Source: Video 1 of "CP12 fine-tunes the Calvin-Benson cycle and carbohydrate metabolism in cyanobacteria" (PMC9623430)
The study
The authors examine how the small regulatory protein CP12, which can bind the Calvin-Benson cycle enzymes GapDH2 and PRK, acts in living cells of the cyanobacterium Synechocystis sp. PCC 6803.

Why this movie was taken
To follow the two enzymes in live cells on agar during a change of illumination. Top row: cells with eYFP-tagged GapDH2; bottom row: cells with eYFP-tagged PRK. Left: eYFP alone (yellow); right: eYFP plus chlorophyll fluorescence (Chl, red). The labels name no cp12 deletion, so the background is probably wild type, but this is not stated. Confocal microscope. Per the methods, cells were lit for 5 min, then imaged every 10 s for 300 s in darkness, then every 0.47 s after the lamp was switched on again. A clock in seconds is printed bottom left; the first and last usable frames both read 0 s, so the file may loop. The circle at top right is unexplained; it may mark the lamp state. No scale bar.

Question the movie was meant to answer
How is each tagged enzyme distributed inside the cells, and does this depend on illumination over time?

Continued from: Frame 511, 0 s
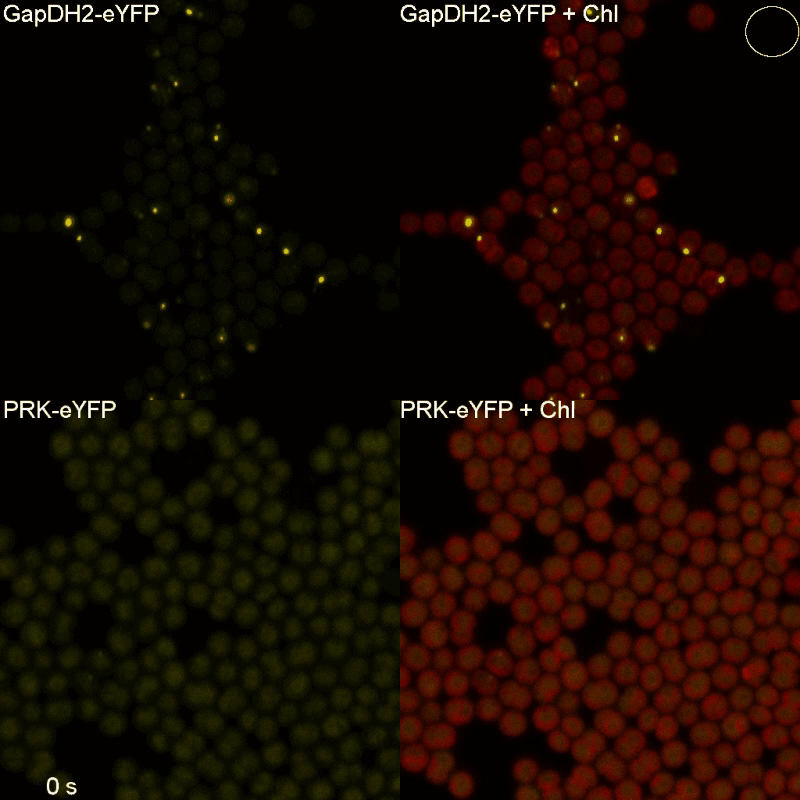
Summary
Synechocystis runs the Calvin-Benson cycle on photosynthetic ATP and NADPH. In darkness, from other work, oxidised CP12 binds GapDH2 and PRK and inactivates them. Here both tagged enzymes also change location. At 0 s PRK-eYFP is diffuse inside the chlorophyll rim; GapDH2-eYFP is faint and diffuse, with intense spots in a minority of cells. In darkness GapDH2 forms small foci in many cells by 20 s and nearly finishes by 60-70 s, and some existing spots brighten too. PRK foci appear from about 30 s, reach half their signal near 60 s and about 90% by 120 s, while some PRK stays diffuse. The foci last to 290 s. After the lamp marker fills at 300 s, PRK foci fade from about 302 s, are half gone by 306 s and nearly gone by 312 s; small GapDH2 foci are half gone at 313 s and mostly gone by about 320 s. Diffuse signal recovers, so both enzymes are released. The dispersed state holds to 349 s, then the movie loops. CP12 reduction and rising NADPH probably drive release, but neither is measured.

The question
The movie clearly answers that distribution depends on illumination: both enzymes are mostly diffuse after light (0 s), clustered in darkness (60-290 s), and dispersed again in light (312 s for PRK, about 321 s for GapDH2, both still at 349 s). Each strain shows one dark-light cycle. It answers only partly for GapDH2's intense spots. Most of those bright at 0 s stay bright through darkness and fade in light, half gone by about 318 s, later than the small foci; a few, such as the large one in the cell chain, had weakened before light, probably through focus. Why they exist at 0 s is not shown. Nor does the movie show whether the enzymes share foci, whether CP12 is required, or whether clustering changes activity. Separate strains make their relative timing suggestive.

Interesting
1. PRK clusters after GapDH2 but disperses earlier, by about 7 s at the halfway point and 11 s at near-completion. PRK may join and leave a GapDH2-CP12 base. The order is clear between these strains; the mechanism is uncertain. Test it by imaging both enzymes in one cell with different tags, with CP12 deleted or carrying mutations in either cysteine pair.

2. Cells respond at different rates: most lose half their PRK focus signal 4 to 9 s after the lamp comes on, about 7% still hold a focus at 312 s, and cells that clustered early do not release predictably early or late. GapDH2 spots that outlast the light lie mainly in cells with unusually strong or weak chlorophyll. Release may be set cell by cell, by redox state or photosynthetic capacity. The variation is clear, its cause a guess. Test it by combining a redox or NADPH sensor with PRK imaging over repeated cycles.

3. Cells keep several small foci that do not collapse into one body and mostly fade in place, although PRK's faintest foci weaken in late darkness while brighter ones gain slightly. Anchoring or confinement could keep them separate, easing rapid release, with slow ripening underneath. Persistence is fairly certain, anchoring and ripening uncertain. Test it by three-dimensional tracking, photobleaching recovery and electron tomography, with tag controls, since eYFP could promote clustering.

